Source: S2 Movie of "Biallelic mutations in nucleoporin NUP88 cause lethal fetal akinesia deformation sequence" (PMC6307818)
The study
The authors use zebrafish carrying a nonsense allele of nup88 (sa2206), together with human and mouse cell lines and fetal tissue, to study what the nucleoporin NUP88 does in vertebrate development and movement.

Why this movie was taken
It is the wild-type (nup88+/+) recording in a touch assay at 4 days post fertilization; companion movies show heterozygous and homozygous siblings. The larva's head is held in 2% low-melting-point agarose and the agarose around the tail has been cut away, so the tail is free. The larva is touched with a plastic pipette tip (on the tail according to the methods, on the trunk according to the figure legend). Single greyscale view, with no fluorescent marker. Recorded at 300 frames per second; 325 frames, so about 1.1 s if no frames were dropped. No clock or scale bar is seen in the two frames checked, and the moment of touch is not stated.

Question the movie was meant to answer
Does a wild-type larva respond to touch, and if so, how does it move and for how long?

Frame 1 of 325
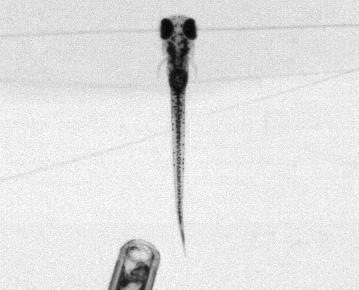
A 4-day zebrafish larva carries a complete touch-to-movement circuit, and the free tail of this wild-type fish will report its output. From other work, touch on the trunk or tail excites Rohon-Beard cells and, increasingly at this age, dorsal root ganglion neurons. They drive spinal interneurons and hindbrain reticulospinal cells, including the Mauthner pair. Motor neurons then release acetylcholine onto the segmented axial muscle. One side contracts first and bends the body; crossed inhibition holds the other side silent, and spinal circuits then alternate the sides to produce swimming. The assay tests this whole chain, so a failure in a mutant sibling could lie in sensation, central relay, neuromuscular synapse or muscle. This fish sets the normal standard.

The larva is now at rest. With the head embedded, the trunk and tail lie almost straight, with only a slight curve near the tail tip, so neither flank is contracting strongly. Both pectoral fins arch slightly out from the body and sweep back. Pigmented eyes and melanophores along the trunk fit its age. The pipette tip is beside the end of the tail with a clear gap between them, so this frame shows no contact, and probably precedes the touch.

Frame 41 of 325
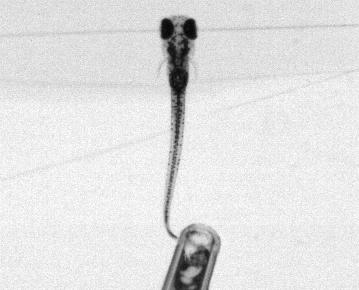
The larva is being touched but has probably not yet responded. The pipette crosses behind or in front of the tail tip between about frames 16 and 31 without displacing it, so that early overlap need not be contact. From about frame 35 the pipette advances toward the head with the tail tip against it, and the tail bows away from the pipette side. This pressing is the first mechanical stimulus the movie shows clearly, and it should bend the skin endings of the touch neurons near the tail tip.

The bow grows steadily, in step with the pipette's advance, and the fine tail end hooks back toward the pipette as if pinned there. A flexible tail pushed lengthwise would buckle in just this way. Axial muscle on the flank away from the pipette could be adding to the curve, but nothing here requires it: the body stays sharp, and no part of it moves faster than the pipette drives it. A sudden speed-up, or alternation to the other side, would show that muscle has taken over.

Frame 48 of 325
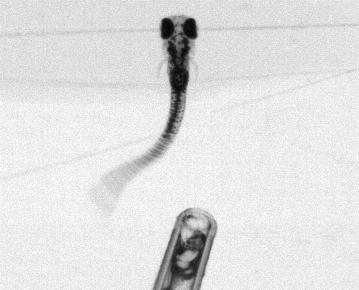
The larva now makes an unmistakable active escape bend: within about 7 ms, between frames 46 and 48, the tail pulls free of the pipette and whips away from it. The curve deepens through the middle of the body, well ahead of the contact point, while the pipette barely advances. Neither a push nor elastic recoil toward straight explains that, so axial muscle on the flank away from the pipette must be shortening powerfully. The tail tip smears within a single exposure and trails the trunk, as expected of a flexible tail dragged through water.

This speed suggests near-synchronous firing of motor neurons to fast muscle along one side, probably through reticulospinal cells such as Mauthner, though the movie cannot identify them.

Through frame 46 the bow only deepened slowly as the pipette pressed on the hooked tip, which supports a passive start. The active bend begins about 40 ms after the tail first visibly gives way. The stimulus that actually crossed threshold may have come later, so this is not a true latency. Alternation has not yet appeared.

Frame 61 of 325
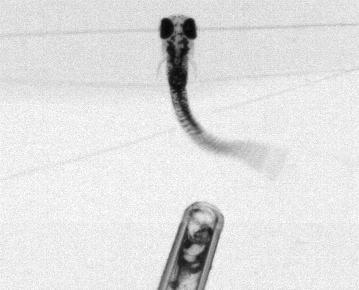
The larva moves from one escape bend into left-right alternation, which shows that its own muscle, not the pipette, now drives the body. The first bend peaks near frame 49, with the tail almost at right angles to the body. The body then swings back, and by frame 53 the tail curves slightly to the other side, by about 20 to 30 degrees. By frame 56 the body is bent to the first side again, and by frame 61 it curves strongly to the other side. A pushed or recoiling tail would not keep reversing and regaining amplitude while the pipette barely moves.

The small opposite bend at frame 53 turns back just where the tail tip meets or overlaps the pipette. Contact may have cut that beat short or given a second touch, so the 23 ms between the first-side peaks at frames 49 and 56 may not be a free swimming rhythm. The tail crosses the pipette again at frames 59 to 60 without being stopped.

In each reversal the front trunk leads and the tail follows about 4 to 6 ms later, which fits head-to-tail motor activation plus water drag. Spinal excitatory interneurons and crossed inhibition probably set the alternation.

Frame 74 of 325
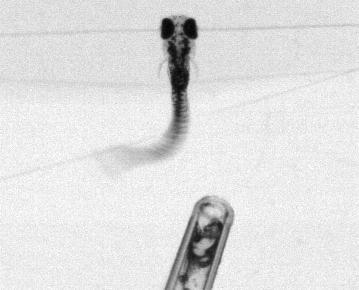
The larva's second-side axial muscle drives a far deeper bend than the first escape, then yields to the opposite flank. Between frames 61 and 66, within about 17 ms, the trunk folds into a C that brings the tail tip forward beside the head. By frame 74 the tail has swept across to the first side. The pipette stays clear of the folded C, so muscle powers this bend, although the tail tip sweeps across the pipette again at frame 72.

The C keeps closing until frame 66 and starts to open at frame 67, so it is a stroke with a brief peak rather than a held posture. Its depth suggests strong, broadly synchronous motor drive. It could be a vigorous counterbend or, if the tail touched the pipette at frames 53 or 59, a second escape volley; the movie cannot separate these.

The tail opens and reverses by frame 69 while the front trunk is still bending further to the second side, and the tail crosses the midline about 10 ms before the trunk does. A simple head-to-tail wave does not fit this stroke, unlike the earlier reversals. The half-stroke from the small first-side beat at frame 56 to this C takes about 33 ms.

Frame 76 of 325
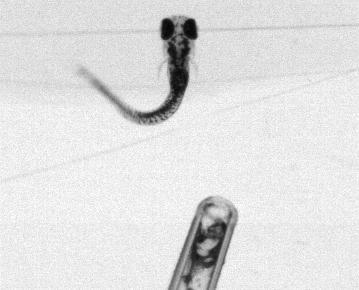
The larva's first-side axial muscle now completes a powerful return stroke, bending the body more deeply than in the first escape bend, which reached only about a right angle. Within about 7 ms the tail swings from pointing sideways to pointing forward, with its tip level with the swim bladder. The pipette is well clear of the body and the bend has gone far past straight, so neither a push nor elastic recoil alone explains it.

The curve also spreads toward the head: the front trunk is nearly straight at frame 74 but strongly bent just behind the swim bladder by frame 76. Front segments may be released late from the opposite side's contraction, or tail inertia may help bend them; the movie cannot separate these.

The tip is sharper at frame 76, suggesting the stroke is slowing near its peak. Crossed inhibition is probably still silencing the opposite flank. In a free fish this stroke would turn the body, but here the agarose holds the head.

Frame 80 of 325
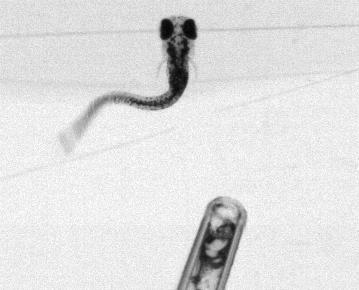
The larva's tail muscle now starts the next reversal while its front trunk still bends to the first side, so the body forms an S with opposite curvature at its two ends. The first-side stroke peaks around frame 77, when the tail tip is sharpest. By frame 78 the distal tail is bending the other way, and by frame 80, 10 ms after the peak, the tip is sweeping backward.

The mid-tail moves headward as the tip moves backward, so drag lag alone does not explain the reversal. Second-side caudal muscle is probably contracting, with elastic recoil adding to the whip. As after the C at frame 66, the reversal appears first toward the tail, although mechanical coupling can make bending differ from the order of motor activation.

If so, my frame 76 suggestion of crossed inhibition across the opposite flank was too broad: it may be regional. The peaks near frames 66 and 77 put this half-cycle at about 37 ms, a little longer than the 33 ms before it.

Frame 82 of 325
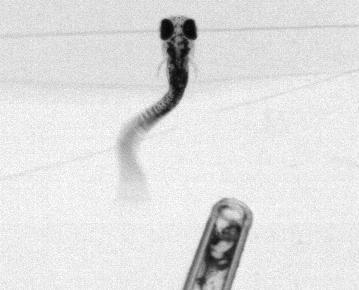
The larva's second-side stroke is at its fast phase, and the reversal that began in the tail now includes the front trunk. In about 7 ms the bend behind the swim bladder opens from nearly a right angle to roughly half that, while the tail swings from sideways to trailing behind the fish. The tip covers about 0.4 body lengths and smears widely within one exposure. The pipette stays clear of it.

The front trunk has not yet passed straight, so elastic recoil and release of first-side muscle could account for much of its unbending. The opposite curve persists in the tail at about the same body level, which favours continued second-side contraction there, helped by inertia. Either way, first-side muscle must shed most of its tension within about 17 ms of the frame 77 peak. In other work, parvalbumin speeds relaxation of fast skeletal muscle by buffering calcium (PMC9138604), and something similar probably helps here. The head barely moves, so the agarose takes the reaction force that would propel a free fish.

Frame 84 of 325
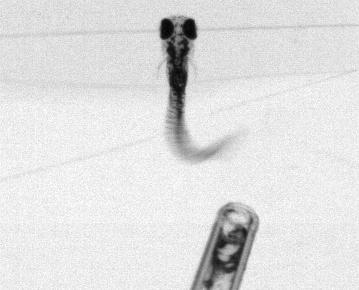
The larva's caudal muscle on the second side carries this stroke well beyond straight, while the front trunk only reaches straight by frame 84. Within about 7 ms the bend in the mid-tail nearly doubles, from roughly 60 degrees to well past a right angle, and the tip passes from trailing to pointing sideways and slightly forward.

Water drag on a passive tail would make the tip lag toward the first side; instead it leads the stroke. Second-side contraction therefore probably drives it, although momentum from the decelerating trunk may add a whip-like boost. The bend deepens at nearly the same body level rather than travelling clearly tailward, which suggests that several caudal segments contract together.

The front trunk could still have straightened by muscle release and recoil alone. The tip remains smeared, so the stroke has probably not peaked. The pipette backs away slightly and a gap remains, so no new touch is seen driving this reversal.

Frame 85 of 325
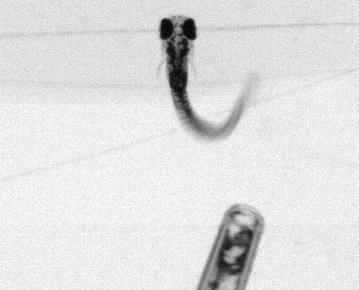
The larva's second-side contraction now probably includes the front trunk as well as the tail. Within a single frame, about 3 ms, the body just behind the swim bladder goes from straight to clearly bent toward the second side, and the hook in the mid-tail opens into a broader U. Release of first-side muscle and elastic recoil would bring this region back to straight but not drive it past, so my frame 84 reservation weakens. Momentum from the swinging tail could still pull it across.

The bend again appears in the tail first and reaches the front trunk later, now on the opposite side from the frame 76 stroke. This repeat suggests a consistent feature of these large strokes, perhaps because the held head makes front segments harder to bend, rather than a headward order of motor firing.

The tip advances about a quarter of a body length and now points forward, still blurred, so the peak is not established. The pipette remains well clear.

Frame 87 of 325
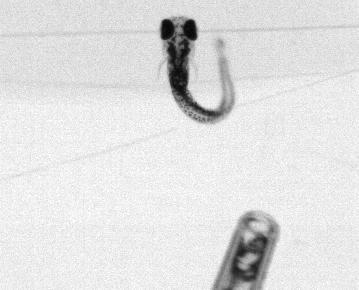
The larva's second-side muscle now folds the body into a deep, hairpin-like C, and the stroke is nearing its peak from front to back. The front trunk bends further by frame 86, then slows, with its melanophores sharply resolved, while the tail keeps closing toward the head. The tip moves from swim-bladder level to just behind the eye and is still slightly smeared at frame 87.

The front trunk holds its bend rather than springing back, which favours active second-side tension, although the swinging tail may still load it and 3 ms is a short hold. The sharpest curve now lies behind the trunk, in the tail. Near the tip the tail curves slightly the other way, probably lagging in the water.

If the peak falls near frame 87, this half-cycle lasts about 33 ms, against roughly 37 ms before. The pipette keeps retreating, so ongoing contact does not sustain these strokes; the circuit probably outlasts its trigger.

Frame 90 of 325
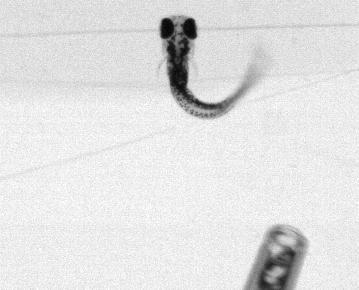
The larva ends its second-side stroke and begins the next reversal, again from the tail. The C peaks at frame 88, when the tip reaches eye level and is sharpest. By frame 89 the tail starts to open, and by frame 90 it swings outward fast enough to smear, pointing obliquely forward instead of lying alongside the head.

The front trunk does not unbend; it keeps its curve or deepens it slightly. It has now held that curve for about 13 ms, since frame 86, which strengthens the case for sustained second-side tension there. Tail-first release also followed the C at frame 66 and the stroke at frame 77, so it is a recurring feature of these large bends.

The tail has not yet curved toward the first side, so muscle relaxation and elastic recoil could explain this opening without first-side contraction. A peak at frame 88 revises the half-cycle to about 37 ms, the same as the previous one. The pipette continues to withdraw, so the rhythm is running without contact.

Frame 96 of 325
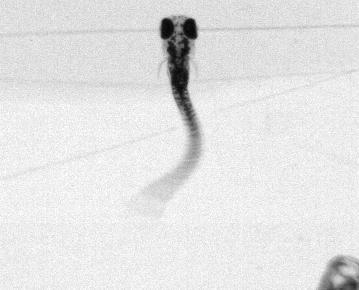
The larva's first-side caudal muscle now drives the new reversal, settling my frame 90 doubt about whether the tail was merely relaxing. By frame 92 the distal tail curves past straight toward the first side, and by frame 96 the mid-tail is strongly bent that way, with the tip across the midline. Drag would hold the tip back; instead it leads, so first-side contraction is likely, helped by recoil and momentum.

The front trunk keeps much of its second-side bend until about frame 92, then opens over the next 13 ms and is nearly straight by frame 96. This mirrors the stroke after frame 77, making tail-first reversal a feature of both sides.

The tail takes about 23 ms from its peak to trail behind the fish, against 17 ms before. It started from a deeper bend, so this need not mean weaker drive. The pipette is now far away, so swimming is outlasting the touch.

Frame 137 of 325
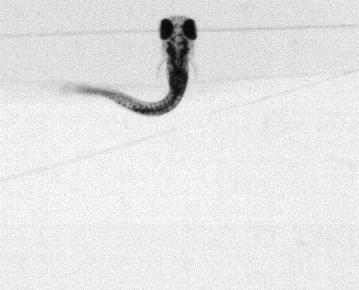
The larva keeps up a left-right rhythm without further pipette contact, and it now looks more like struggling than ordinary escape swimming. Its muscle produces a deep first-side C peaking at frame 102, a second-side C at frame 115 and another first-side C at frame 133. At the second-side peak the tail tip reaches or overlaps the side of the head just behind the eye, so the fish may be touching itself. At each reversal the tail crosses the midline about 8 to 10 ms before the front trunk, which keeps its old bend. In other work, restrained larvae struggle with slow, large bends that start in the tail and spread headward. That pattern could be the spinal circuit's own output, so I leaned too heavily on mechanical causes at frame 85.

These peaks give half-cycles of about 47, 43 and 60 ms after frame 88, longer than the earlier 37 ms, so the rhythm is slowing while the bends stay deep. The motor drive is probably fading in pace rather than in strength.

By frame 137 the larva is still bent to the first side, but the tail has opened to point sideways and its distal part curves the other way. This is the tail-first release after the C at frame 133. The pipette has left the view by about frame 100, and movement has lasted about 300 ms since the active onset.

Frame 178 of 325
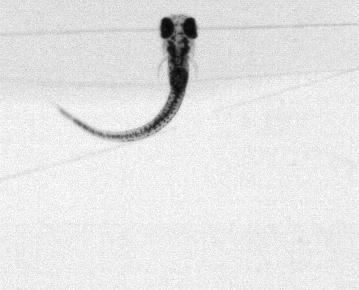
The larva completes one more pair of powerful strokes and starts another, and then the recording appears to jump. Second-side muscle folds the body into a C by frame 145 and keeps it closed for about 20 ms, with the tail tip against or over the side of the head. First-side muscle then bends the body back deeply, peaking near frame 166. In both reversals the tail again leads the front trunk, and the half-cycles are about 50 to 60 ms, so the slow, struggle-like rhythm persists without losing depth.

The tail reverses again by frame 171, and by frame 176 the larva is swinging fast into another second-side C. At frame 177 it instead lies in a smooth first-side arc with a sharp tip. The tail would have to turn by more than 250 degrees in 3 ms, several times faster than any other stroke, so frames are almost certainly missing here. At least the rest of this second-side C and a return to the first side took place unseen; at the previous pace that alone would need roughly 70 ms.

By frame 178 the larva moves slowly, and its arc is opening. Strong alternation was therefore still running about 430 ms after active onset, and it ended at an unknown later moment.

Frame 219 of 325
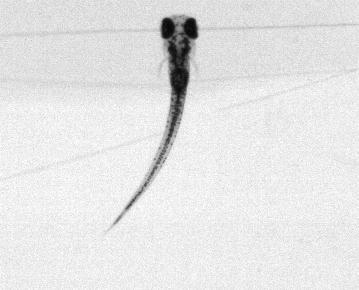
The larva has stopped its rhythmic strokes, and its body now settles back toward straight. Over about 137 ms the first-side arc opens steadily, with no second-side bend and no tail-first reversal. The distal tail turns by roughly 30 degrees in the first 23 ms but by under 10 degrees in the last 23 ms. This smooth, slowing return without overshoot fits elastic recoil of notochord, skin and muscle, damped by water, as spinal motor drive ends. Slowly fading first-side tone, perhaps in slow fibres, could also prolong it; kinematics alone cannot separate the two.

The arc is probably what remains of a last first-side stroke that fell in the missing frames before frame 177. The end of the bout was therefore not recorded: alternation lasted at least about 0.43 s after active onset, and its true length is unknown. The spinal circuits probably fell silent as excitation from the touch waned, although fatigue or active stopping signals remain possible. The larva is still gently curved at frame 219, so it has not fully returned to its resting posture.

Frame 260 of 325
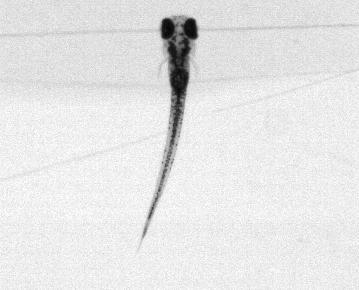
The larva is coming to rest, with no further strokes on either side. Its first-side curve keeps opening, but most of the change comes early: the distal tail turns by roughly 12 degrees between frames 219 and 233, then only about 7 degrees over the remaining 90 ms, and it moves very little after frame 253. This decaying return without overshoot supports elastic recoil damped by water.

The tail is still gently bent and has not reached the nearly straight posture of frame 1. Weak first-side tone, perhaps in slow muscle fibres, may be holding part of the curve. Slow viscoelastic creep of the tissue could look the same.

No stroke has appeared since the smooth opening began at frame 177, some 277 ms of recorded time, so the swimming circuits have probably ended the bout rather than paused between strokes.

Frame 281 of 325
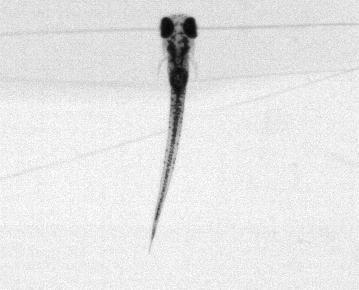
The larva's tail is still relaxing toward its resting posture. Over 70 ms the distal tail turns by roughly another 5 degrees in one direction, at a fairly even pace until about frame 277, then more slowly. The front trunk hardly changes, and the body keeps a slight first-side curve.

This slow drift argues against a new fixed resting posture. Elastic recoil damped by water should slow steadily, so continued opening at an even pace suggests that weak first-side muscle tone is fading, perhaps in slow fibres, or that the tissue is creeping. Faint second-side tone or residual water flow could also move the tail this little; the movie cannot separate them.

No stroke or reversal appears in the 350 ms or so recorded since frame 177, so the swimming circuits still look silent.

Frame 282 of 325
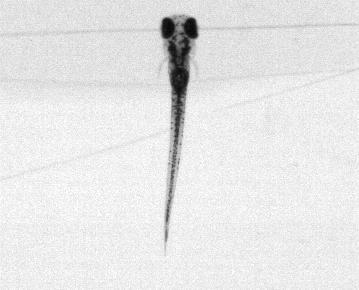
The larva now lies nearer its straight resting posture, but this step is probably not a movement made in 3 ms. The distal tail turns by roughly 6 to 8 degrees toward straight from one frame to the next, more than in the preceding 70 ms, yet the tail tip is sharp in both frames, whereas fast strokes smeared it. The head also shifts slightly along with the agarose edges. A gap in the recording, with missing frames, fits best, as it did between frames 176 and 177.

On that reading, the larva simply kept relaxing out of view, as first-side muscle tone faded or elastic recoil finished, and the lost time is unknown. A brief second-side twitch that started and stopped between exposures is possible but less likely. The body does not pass straight, so there is no sign of renewed alternation.

The further straightening argues against a permanent new posture. With two probable gaps, elapsed times across either step cannot be trusted.

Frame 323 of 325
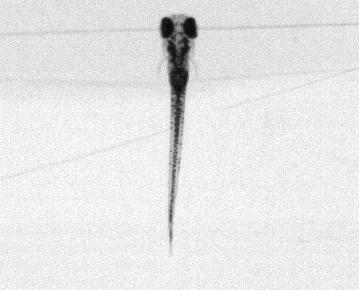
The larva ends the recording at rest, its body still easing toward straight with no renewed swimming. Over about 137 ms the tail turns by only about 2 to 3 degrees, always away from the first-side curve and at a fairly even pace, while the tip stays sharp and the front trunk hardly moves.

Simple recoil against water should slow as it nears its endpoint, so this steady creep fits slowly fading first-side muscle tone, or viscoelastic relaxation of muscle, skin and notochord. Residual water flow could also contribute. The slow drift supports my view that the step at frame 282 was missing time rather than a twitch, because nothing around it in this quiet phase moves comparably fast.

The touch therefore evokes an escape bend, then large alternating strokes for at least about 0.43 s, with the end of the strokes unrecorded. Sensory, spinal, neuromuscular and muscle function are intact enough to produce this, and motor circuits then probably return to silence.

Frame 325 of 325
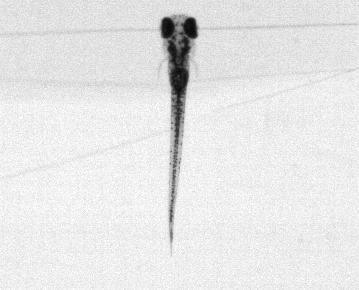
The larva stays at rest through the last two frame intervals, about 7 ms, with no bend, twitch or reversal. Its head, trunk and sharp tail tip hold the same nearly straight posture, and any shift is no larger than the flicker between frames. At the pace of the slow drift before frame 323, the tail would turn by only about a tenth of a degree here, so this interval cannot show whether that relaxation has finished.

The wild-type answer stands: the larva responds to touch with an escape bend and then large alternating strokes that last at least about 0.43 s. Quiet axial muscle fits motor circuits that are no longer driving strokes, but weak tone or subthreshold activity would not be visible. The probable gaps before frames 177 and 282 could hide the end of this bout or further movement.

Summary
Touch neurons in a zebrafish larva excite hindbrain and spinal circuits, which drive motor neurons and axial muscle on alternating sides; this wiring is known from other work. Here only the movement is visible. The larva lies nearly straight at first. The pipette overlaps the tail tip from about 0.05 s without moving it, then from about 0.12 s (frame 35) presses on it, and the tail bows slowly, probably pushed. At about 0.15 s (frames 46 to 48) muscle on the flank away from the pipette whips the tail free, bending the body to about a right angle. After brief smaller beats, in which the tail meets or crosses the pipette, the two sides alternate in deep C-bends while the pipette withdraws. Half-cycles lengthen from about 35 ms to about 45 to 60 ms while the bends stay deep. The circuit therefore probably outlasts its trigger. A second-side C is still forming at frame 176, but frame 177 shows a smooth first-side arc, so frames are almost certainly missing and the end of the bout was not recorded. The body then eases toward straight and rests, probably through elastic recoil and fading muscle tone. Times after frame 176 are uncertain, and a second probable gap lies before frame 282.

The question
Yes: this wild-type larva responds to touch with an escape bend, then vigorous left-right strokes. The movie answers clearly whether and how it moves. Frames 46 to 49 show the active bend and frames 61 to 176 the alternation (66, 77 and 88 show opposite bends at their peaks). Duration is answered only as a lower limit: strokes continue for at least about 0.43 s after active onset. The active bend starts about 40 ms after the tail is first visibly pushed, but when touch crossed threshold cannot be seen, and repeat contact near frames 53, 59 and 72 is possible. One fish with no mutant alongside cannot show what NUP88 does.

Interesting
1. The order of bending switches. In the first reversals (frames 50 to 60) the front trunk leads the tail by about 4 to 6 ms; from the C at frame 66 onward the tail leads, usually by about 8 to 10 ms and by less in two late strokes, on both sides. This could be a switch from escape swimming to a struggling motor program, or mechanics of a held body. I am confident of the pattern, unsure of its cause. Motor nerve recordings along the body in paralysed larvae would separate them.

2. The switch to large strokes follows beats in which the tail meets or crosses the pipette (frames 53 and 59). A second touch may have restarted or strengthened the response, or the circuit may have switched by itself. Confidence is moderate. A brief, contact-timed water pulse, with calcium imaging of Mauthner and spinal neurons, would test this.

3. After the strokes stop, a first-side curve fades over more than 0.3 s of recorded time. The heterozygous and homozygous companion recordings also end with a slow opening from a bend, so this need not be special to this fish. Slow-fibre tone may linger, or tissue may creep passively. Confidence is low. Muscle recordings, or comparing relaxation after passive bending of paralysed larvae, would decide.

